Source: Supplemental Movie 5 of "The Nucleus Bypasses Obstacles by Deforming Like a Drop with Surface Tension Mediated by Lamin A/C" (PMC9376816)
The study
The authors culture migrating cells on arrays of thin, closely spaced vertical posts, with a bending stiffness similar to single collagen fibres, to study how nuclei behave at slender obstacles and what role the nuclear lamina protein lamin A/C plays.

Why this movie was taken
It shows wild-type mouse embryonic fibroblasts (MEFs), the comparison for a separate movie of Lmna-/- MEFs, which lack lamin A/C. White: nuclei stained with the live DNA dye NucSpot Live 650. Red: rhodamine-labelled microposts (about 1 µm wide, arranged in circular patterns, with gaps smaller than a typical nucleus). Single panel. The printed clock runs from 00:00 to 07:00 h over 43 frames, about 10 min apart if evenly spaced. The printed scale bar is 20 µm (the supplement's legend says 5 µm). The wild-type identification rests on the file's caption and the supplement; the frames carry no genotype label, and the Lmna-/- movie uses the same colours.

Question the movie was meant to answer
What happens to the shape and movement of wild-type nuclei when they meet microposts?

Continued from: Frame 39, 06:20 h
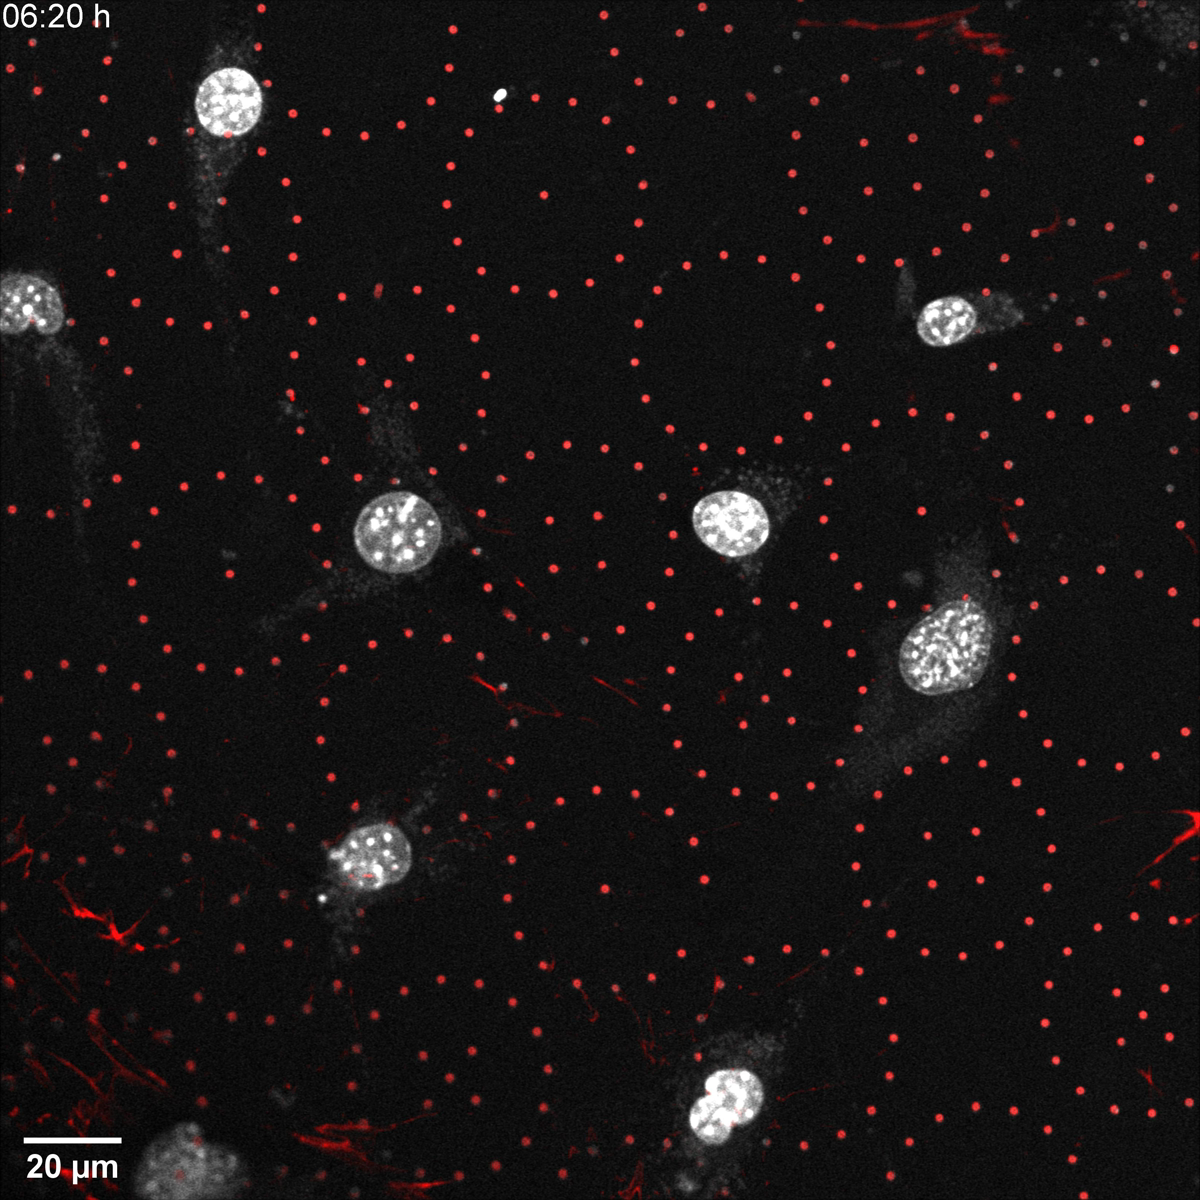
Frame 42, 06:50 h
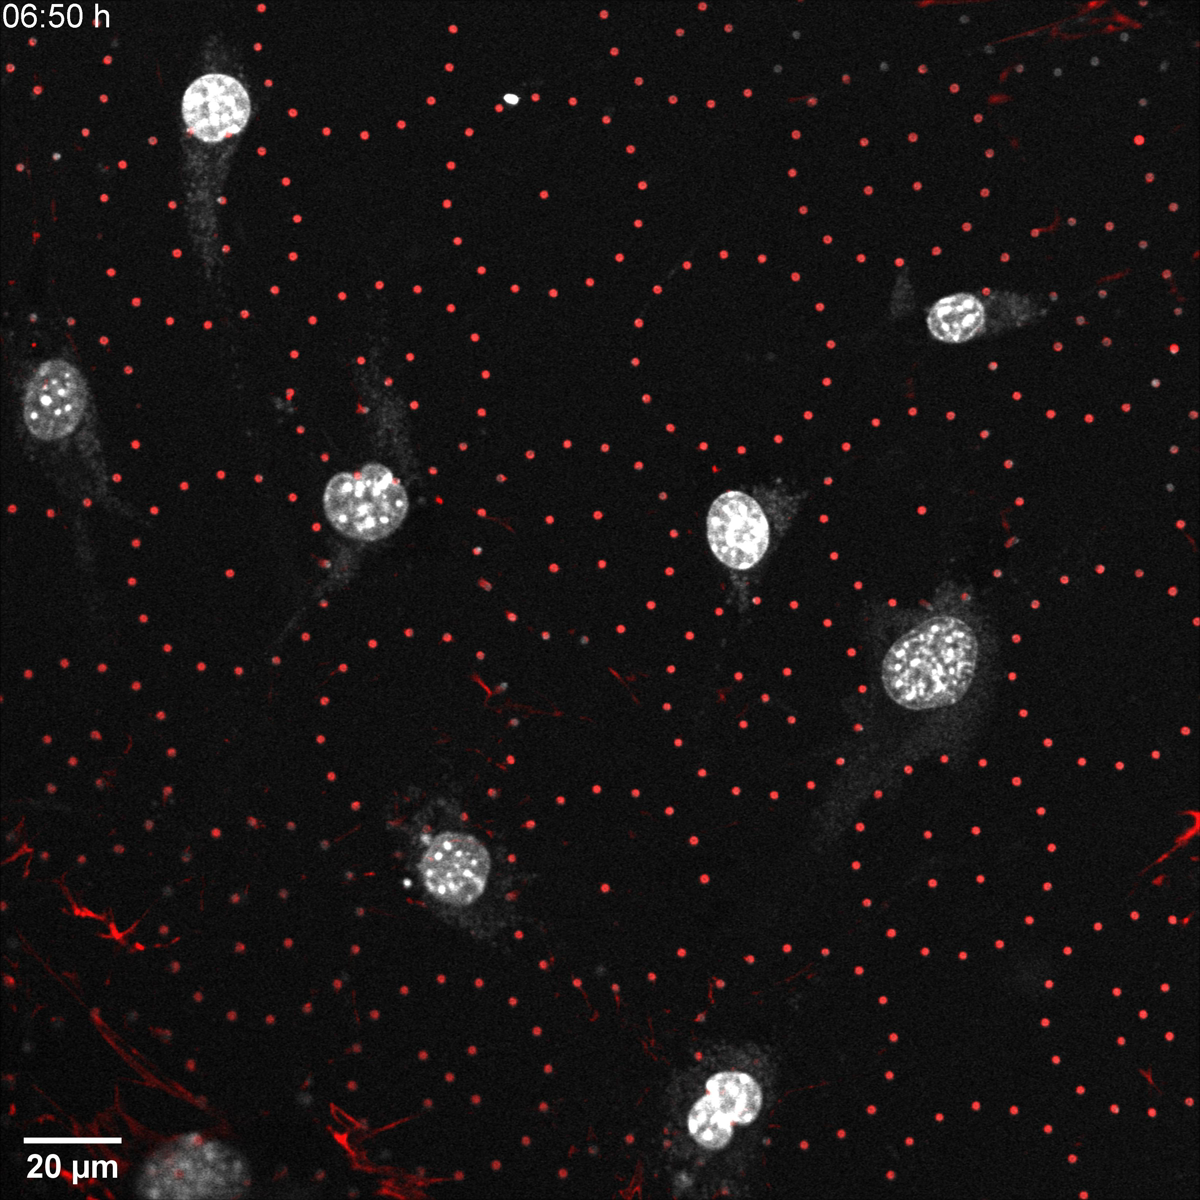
Wild-type nuclei keep denting and recovering as they move, depending on contact. The central nucleus, smooth through its earlier travel, advances about 9 µm into a row of posts. It flattens slightly by 06:40, when a post at its edge looks smeared and is probably bent. By 06:50 that post sits in a sharp notch between two small lobes, so a round nucleus folds within about ten minutes of being loaded. The left-edge nucleus does the reverse: deeply notched at 06:30, it is already an oval past its post by 06:40 and smooth by 06:50, after about 20 µm of travel. Rebound within ten minutes is consistent with a tense, elastic lamina.

The lower-left nucleus moves about 17 µm and becomes round. Both small DNA-positive bodies travel with it, separate from its edge again, as expected of micronuclei or other DNA-containing bodies in the same cytoplasm. The upper-left nucleus turns about another 85° counterclockwise by 06:30, then slows almost to a stop, so its spin comes in bouts. The daughter nucleus stays smooth away from close post contact, while the lower nucleus, barely moving, remains deeply bilobed.

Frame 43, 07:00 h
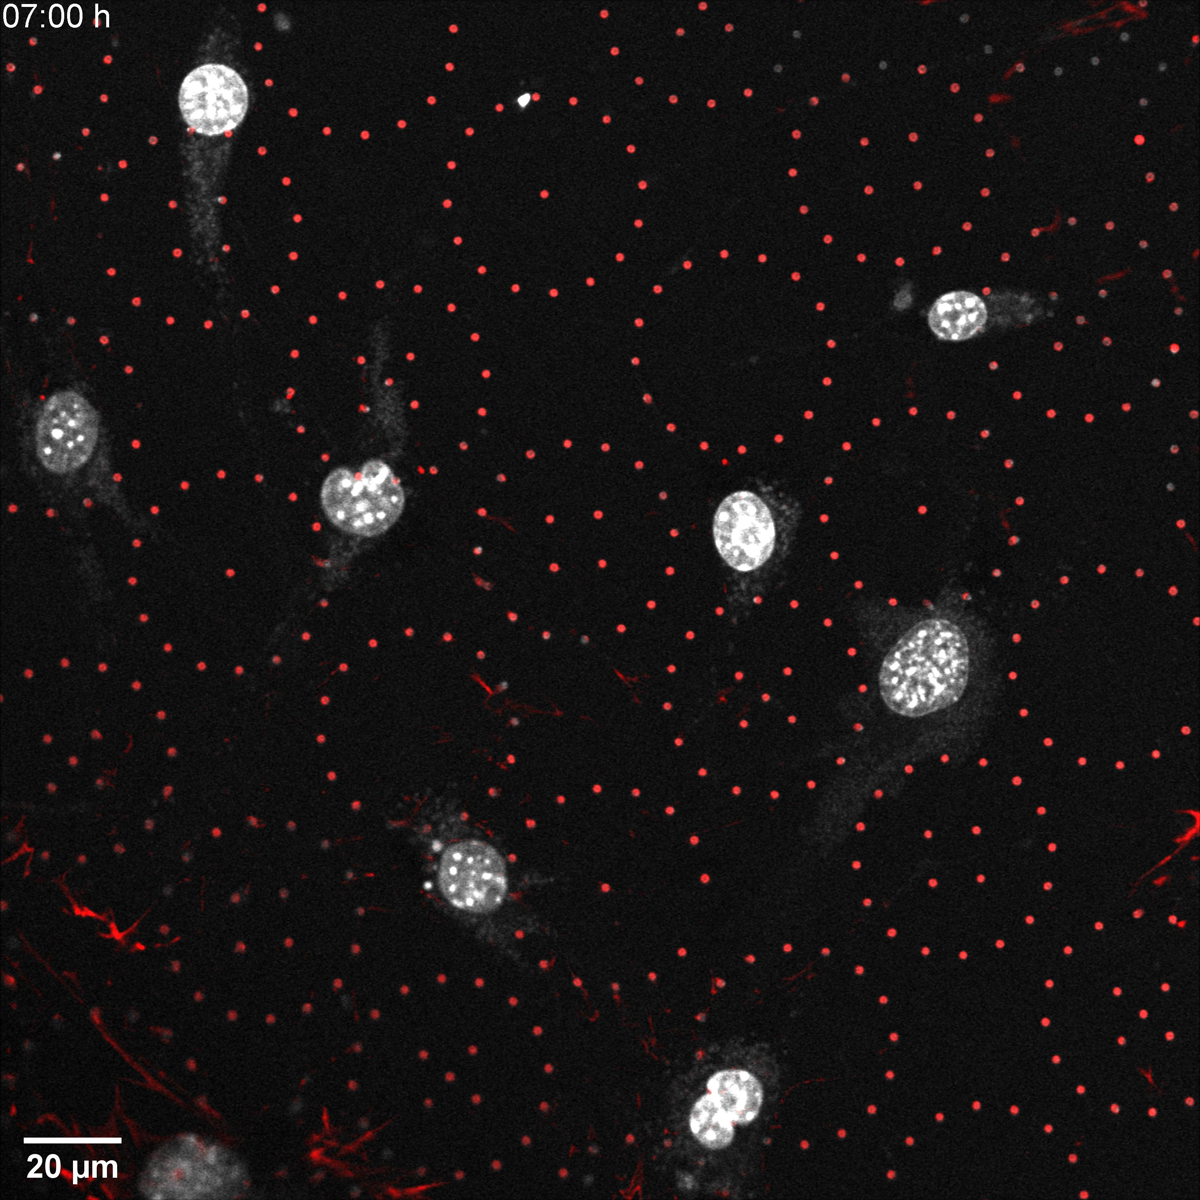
These wild-type nuclei end the movie as they have behaved for most of it: dented where a post holds them, smooth where they move freely. The central nucleus shifts only about 1 µm and stays folded around its post, with the notch slightly deeper and the neighbouring lobes still distinct, so the fold persists at least ten minutes under load. The lower nucleus likewise keeps its narrow neck. The left-edge nucleus travels about 7 µm without losing its smooth oval outline, while the daughter nucleus remains smooth with little displacement.

The lower-left nucleus advances about 4 µm and stays round. The two small DNA-positive bodies still accompany it, as they have since the start, before it cleared any post. That favours pre-existing micronuclei over fragments shed during its passage, though their origin remains unknown.

Over seven hours, indentation was local and largely reversible, usually within tens of minutes, with occasional refolding and one nucleus drawn into a long teardrop before it came free. An elastic lamina containing lamin A/C fits this, but its specific contribution requires the Lmna-/- comparison.

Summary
Wild-type fibroblasts carried their nuclei through the flexible posts by local nuclear denting, likely post bending, sliding, rotation and shape recovery. Cytoskeletal forces probably supplied the drive, and an elastic, lamina-bound nucleus the rebound; neither was labelled. The oval nucleus travelled farthest, about 145 µm net, passing an 8 µm gap at 01:30–01:50, passing a post from front to back at 02:30–03:30, and drawing in a pinched trailing lobe by 04:20. The central nucleus slipped between posts at 04:50–05:10, moved freely, then folded around another post at 06:50. The lower-left nucleus, touching a post from the start, held a deep notch from about 01:40 and cleared that post by 04:40; its hollow then took some 40 minutes more to fade. The lower nucleus folded by 01:00, pivoted around its post by 01:50, became nearly ovoid at 05:10, refolded by 05:40 and ended deeply bilobed, after only about 17 µm net travel. A giant nucleus entered mitosis and reached anaphase by 02:10. Its daughters rebuilt nuclei that soon dented; the tracked one became bilobed, then smooth by about 06:10–06:20. One pale nucleus at the edge was drawn into a teardrop about 34 µm long before its tip retracted at 04:00–04:10.

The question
Wild-type nuclei dent locally around posts, keep moving in many cases, and usually become smooth after contact ends. The movie answers the shape question clearly: 01:30–01:50 and 04:10–04:20 show passage and rebound, 04:10–05:20 shows slower fading of a long-held notch, and 05:10–05:40 shows recovery followed by refolding. It answers the movement question partly. Most nuclei are not trapped, yet the lower nucleus stays folded with little progress and the teardrop nucleus was held for about two hours. Without post-free cells we cannot say whether contact slows them. Whether nuclei ride over posts or close around them is unresolved.

This movie alone cannot judge lamin A/C's role, but the paper's Lmna-/- movie looks very different: its nuclei are far more elongated (median length-to-width ratio about 2.3 against 1.3 here), and several trail long threads. That is one movie per genotype, with the same nuclei counted repeatedly. It agrees with later work in endothelial cells, where nuclei depleted of lamin A/C kept indentations away from microposts while control nuclei kept smooth, drop-like contours, taken as evidence that lamin A/C gives the nucleus surface tension [PMC12910434].

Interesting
1. Division succeeds among posts, and both daughters dent by 03:30, within 80 minutes of anaphase. Newly rebuilt nuclei might be softer. The events are clear, but softness is a guess, since older nuclei also dent. Tagged lamin A and indentation depth against time since mitosis would test it.

2. Two small DNA-positive bodies accompany the lower-left nucleus from 00:00 to 07:00, so they were not shed during its passage past posts. Micronuclei are the likeliest reading, but mitochondrial or engulfed DNA is possible. Envelope, cGAS and nuclear-import reporters would distinguish these and detect rupture.

3. Nuclei rotate among the posts. The upper-left nucleus turns about 300° counterclockwise between 05:40 and 06:30 while hardly moving, and the central one about 115° clockwise between 05:30 and 06:20, before it folds. Rotation might help nuclei reorient around obstacles. The turns are clear, their function speculative. Three-dimensional chromatin tracking with dynein inhibition or LINC disruption would test it.

4. The teardrop nucleus shows that normal lamin A/C does not exclude long-lasting hold-ups. Its abrupt release suggests stored tension, but it was poorly focused and could have been pulled by a stuck cell tail rather than snagged itself. Imaging the envelope, cell edge and post together would tell.

